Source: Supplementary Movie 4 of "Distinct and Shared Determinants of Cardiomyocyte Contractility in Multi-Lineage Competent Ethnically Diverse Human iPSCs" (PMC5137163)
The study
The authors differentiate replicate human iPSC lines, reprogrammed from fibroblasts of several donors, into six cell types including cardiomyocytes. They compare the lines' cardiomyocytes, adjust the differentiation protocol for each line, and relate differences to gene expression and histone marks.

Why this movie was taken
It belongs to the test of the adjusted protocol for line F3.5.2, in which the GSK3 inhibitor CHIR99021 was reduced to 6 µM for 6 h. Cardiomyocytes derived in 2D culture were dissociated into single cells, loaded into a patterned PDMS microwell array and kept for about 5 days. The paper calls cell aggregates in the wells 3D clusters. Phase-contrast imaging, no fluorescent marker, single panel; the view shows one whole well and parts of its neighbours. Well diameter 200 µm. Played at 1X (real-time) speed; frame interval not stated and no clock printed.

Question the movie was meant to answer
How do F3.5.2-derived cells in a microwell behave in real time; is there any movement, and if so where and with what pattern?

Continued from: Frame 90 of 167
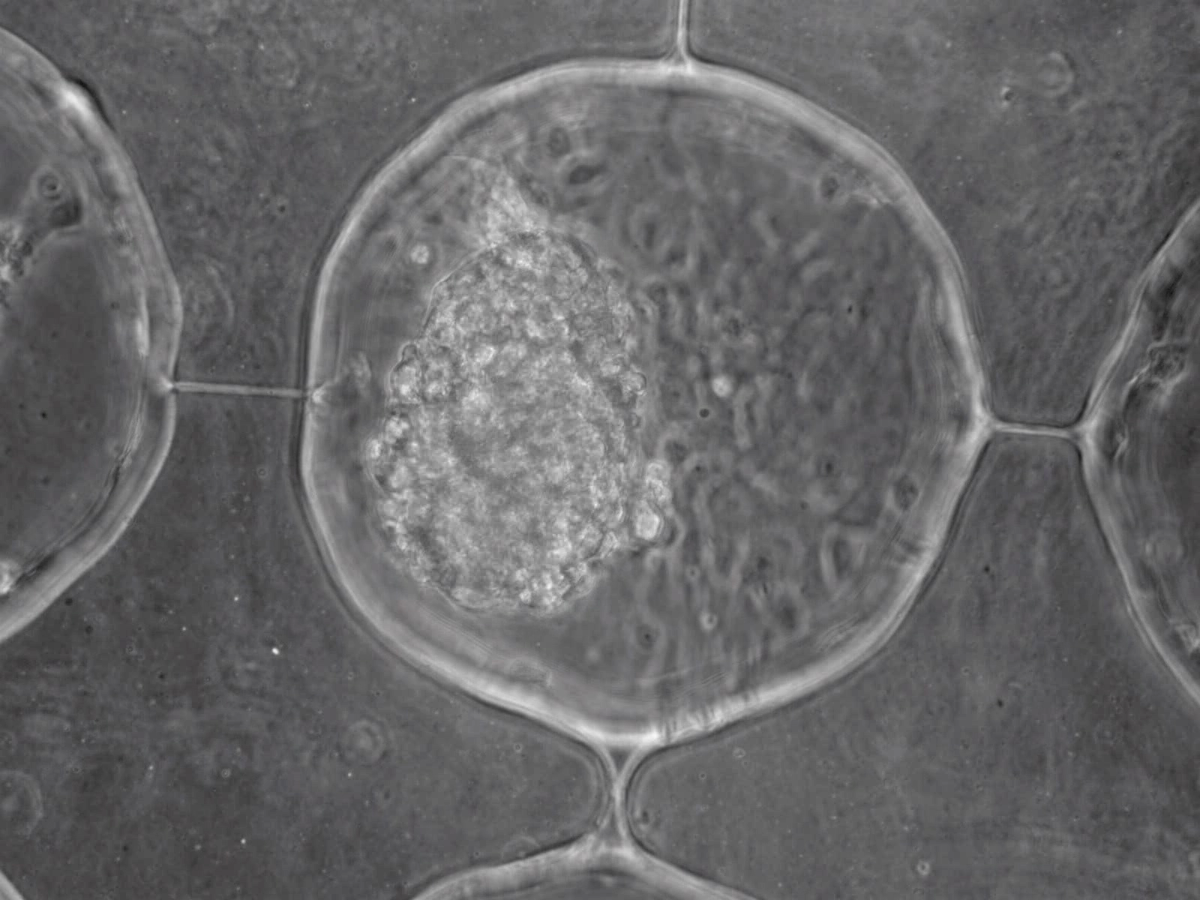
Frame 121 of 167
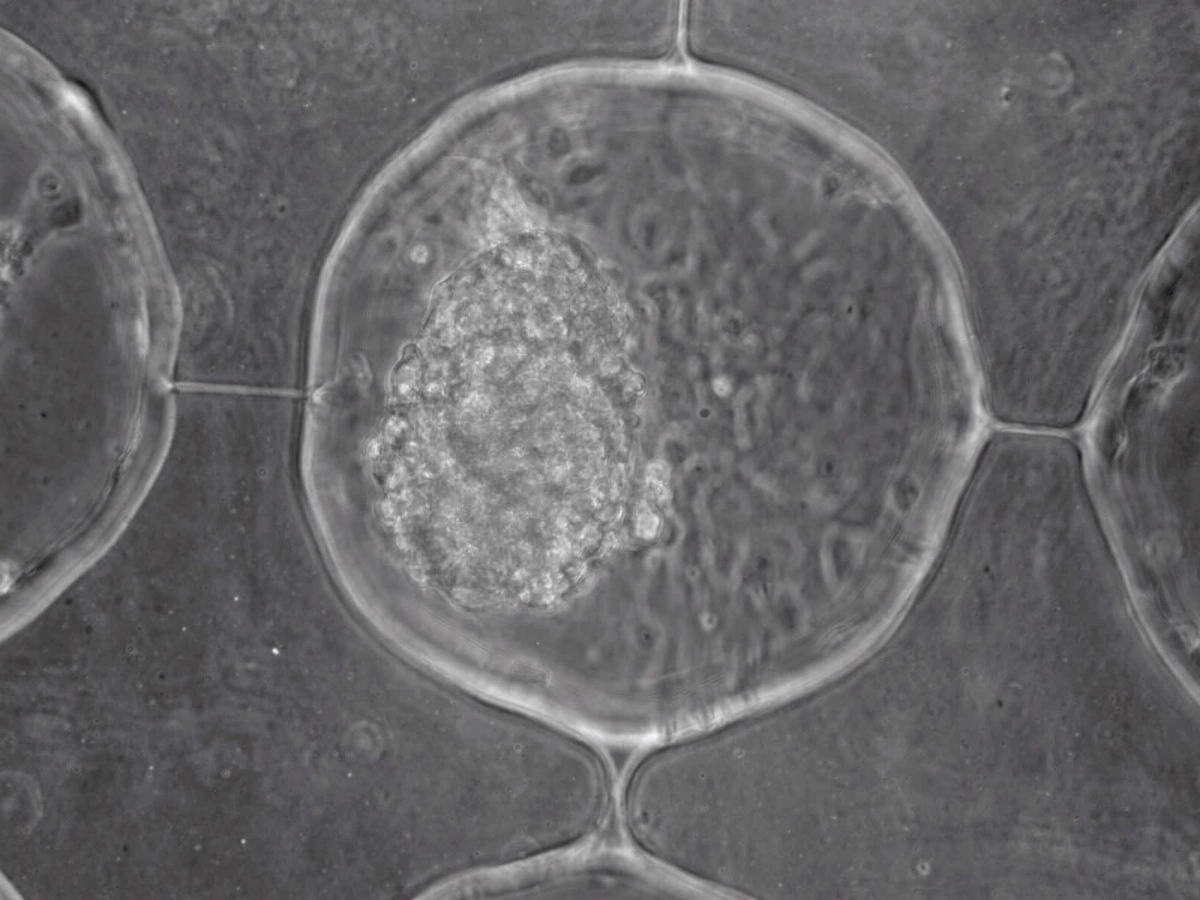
The cluster has beaten three more times, in frames 97–100, 103–110 and 116–120, and by 121 it is back at rest. The last beat is the clearest: the cells are still in 115, sharply resolved at full displacement in 116–118, partly recovered in 119–120 and within about 0.1 µm of rest in 121. This repeats the abrupt shortening and slower recovery expected when calcium release outpaces its removal.

The middle beat looks longer because one smeared exposure, with cells caught part of the way to full shortening, is repeated from 103 to 107 before the displaced form appears in 108; this is probably uneven frame capture rather than prolonged contraction. The starts therefore seem uneven (97, 103, 116), but the cluster returns to rest at 101, 111 and 121, exactly ten frames apart. Pacemaking cells thus appear to reach threshold at a steady pace. The size of the displacement is also steady, about 2 µm at the wall-facing flank, so calcium handling shows no sign of fatigue or alternating strong and weak beats within this stretch. The resting form matches the earlier one, so recoil remains complete.

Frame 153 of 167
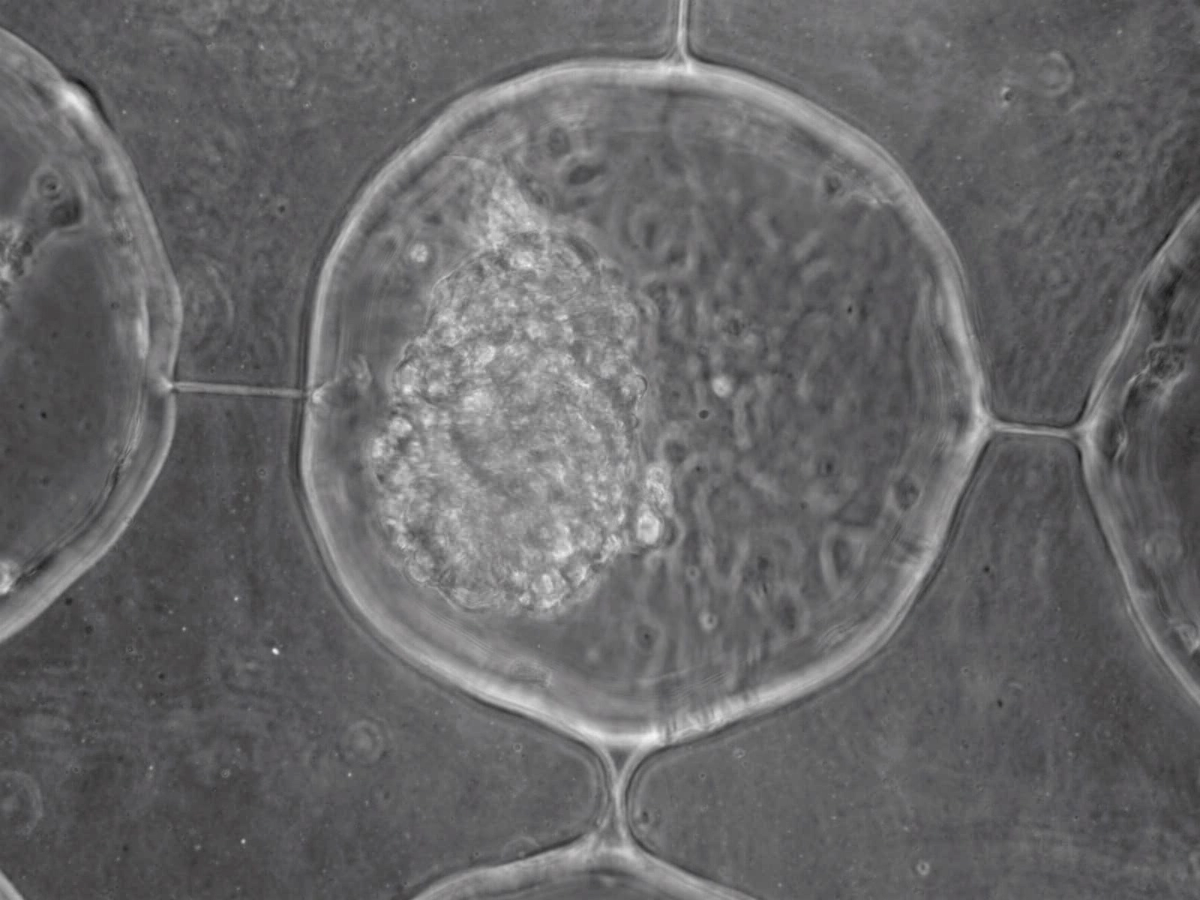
The cluster is shortening again at frame 153, the fourth contraction since frame 121 after those in 127–130, 134–140 and 146–150. In 153 the cells are smeared and the wall-facing flank has been carried inward by about 1 µm, roughly half of what it reaches at full contraction, so this is a beat caught on the way to its peak. The earlier beats again show sharp cells at full displacement, for example in 146–149, followed by relaxation through a half-recovered form in 150 and near rest in 151–152.

The starts at 127, 134, 146 and 153 alternate between short and long gaps, which could suggest irregular pacemaking. However, the smear at 134 is repeated to 137 before the peak appears, as uneven capture would produce, and the returns to rest at 131, 141 and 151 are again ten frames apart. The rhythm is therefore probably steady. At each peak the wall-facing flank moves in while the broad end bulges outward by up to about 1 µm, so nearly incompressible tissue is reshaped rather than shrunk. The strand barely moves and the loose flank cells are dragged along, and the cluster shows no compaction or detachment.

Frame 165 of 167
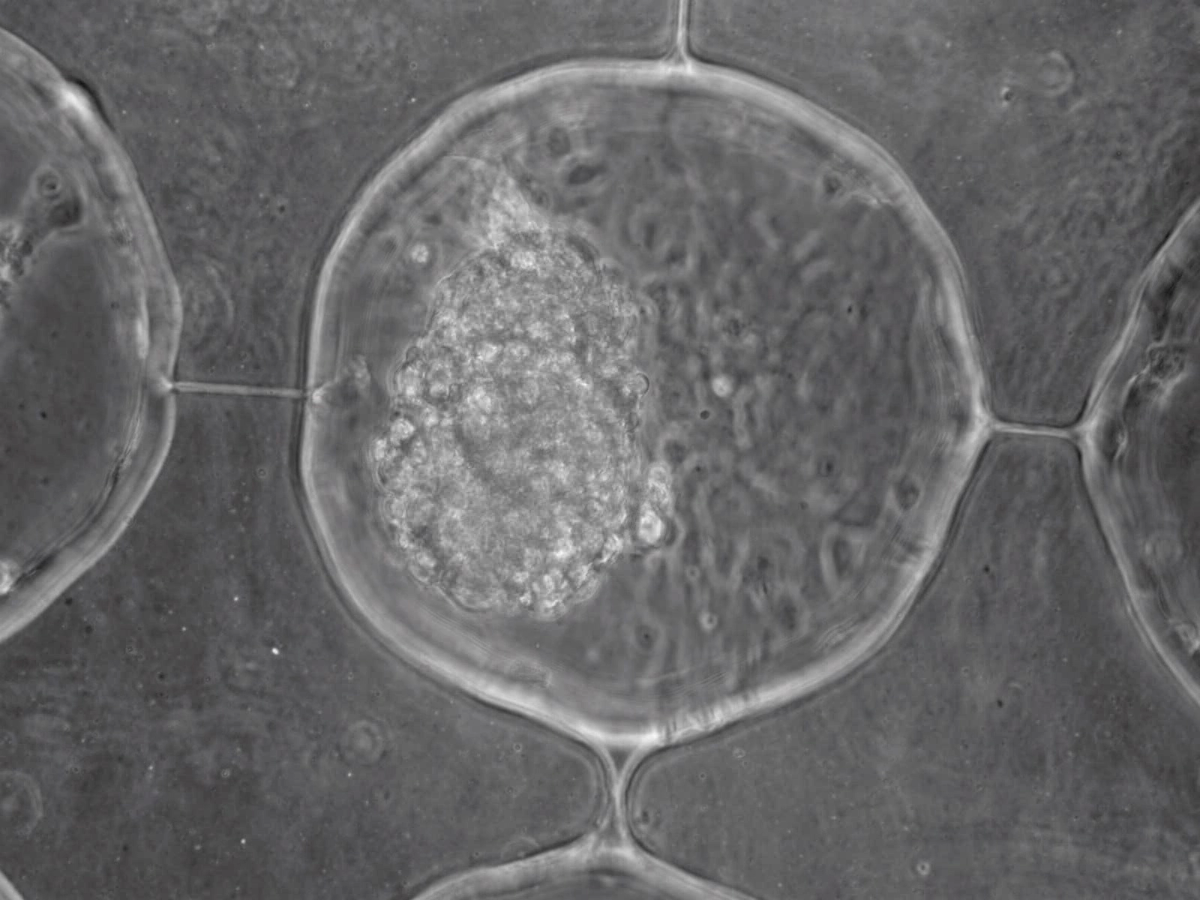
The cluster completes the frame 153 contraction, rests, and contracts again at frame 165. The smeared exposure is repeated to 156; in 157–158 the cells are sharp and fully displaced, so this is the peak of that beat. In 159–161 they are about three-quarters recovered, and in 162–164 they are at rest. In 165 the interior and wall-facing flank have again moved by up to about 2 µm within a single frame and stay sharp, as expected when the cluster has reached or nearly reached peak shortening.

The return to rest at 162 comes 11 frames after the previous one at 151, in keeping with intervals of 9–11 frames since frame 29, on average about 10. The rhythm is therefore close to even. The strand moves only a few tenths of a micrometre; the loose flank cells are carried about 1 µm with the margin beside them. The resting form in 162–164 lies within about 0.1 µm of that at the start, so calcium removal and recoil restore the cluster after every beat. Repeated, unstimulated contraction of the whole body supports working, coupled cardiomyocytes in this F3.5.2 cluster; phase contrast cannot show what fraction of cells contract.

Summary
The dissociated F3.5.2 cells have rebuilt a cohesive 3D cluster, which beats without stimulation. In iPSC-derived cardiomyocytes generally, pacemaking depolarisation opens L-type calcium channels, calcium released from the sarcoplasmic reticulum (PMC3567046) drives sarcomere shortening, and gap junctions spread excitation; calcium removal and elastic recoil then restore the resting shape. The movie shows only the mechanical result.

The cluster is seen contracting at frame 6 and then, from frame 26 on, in 15 beats first visible at 26, 33, 46, 56, 67, 76, 86, 97, 103, 116, 127, 134, 146, 153 and 165. The smears at 6, 33, 56, 86, 103, 134 and 153 belong to these beats: the cells are displaced in the same direction as at full shortening, and most are followed by a sharp, fully displaced form. Shortening takes one or two frames, and recovery ends in a slower tail of a few frames.

At peak the wall-facing flank moves inward by about 1.5–2 µm, and the broad end bulges outward by up to about 1 µm. Between beats the cells return to within about 0.1 µm of their starting places, so beating causes no visible compaction or detachment.

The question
The cluster moves, with repeated spontaneous contractions. The wall-facing flank and the adjoining body move most, the interior and narrower end by about 1 µm toward the open well. The loose flank cells are dragged about 1 µm, and the strand toward the well wall moves only a few tenths of a micrometre. The pattern is regular: the cluster returns to rest every 9–11 frames, on average about every 10, with nearly the same displacement in each beat recorded at its peak.

The movie answers clearly whether and where movement occurs and that its rhythm is close to even. Without a frame interval I cannot give beats per minute. Phase contrast cannot show which cells actively contract.

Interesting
The cluster deforms unevenly: one flank is drawn in and the body shifts toward the open well, while the broad end bulges. This could reflect partly aligned myofibrils, a passive region, or the strand restraining one end. I am sure of the deformation, not its cause. Displacement mapping with calcium imaging, then α-actinin and troponin staining of the same cluster, would test this; cutting the strand would test restraint.

The apparent rest from frames 7 to 25 is probably not a pacemaker pause. One image fills frames 7–12 and another fills 15–21, and the steady rhythm carried backward from later beats places one contraction near frame 6, where it is seen, and another in the second repeated stretch. Repeats also explain why beat starts look uneven (6–13 frames apart) while returns to rest are even. I am fairly confident; a raw timestamped recording would decide.

A rounded cell on the open-well margin changes its edge contrast at each of several peaks examined, as well as shifting slightly. Tissue there may tilt or thicken out of the focal plane, so in-plane movement may underestimate contraction. I am moderately sure; fast light-sheet volumes or side-view imaging would test it.

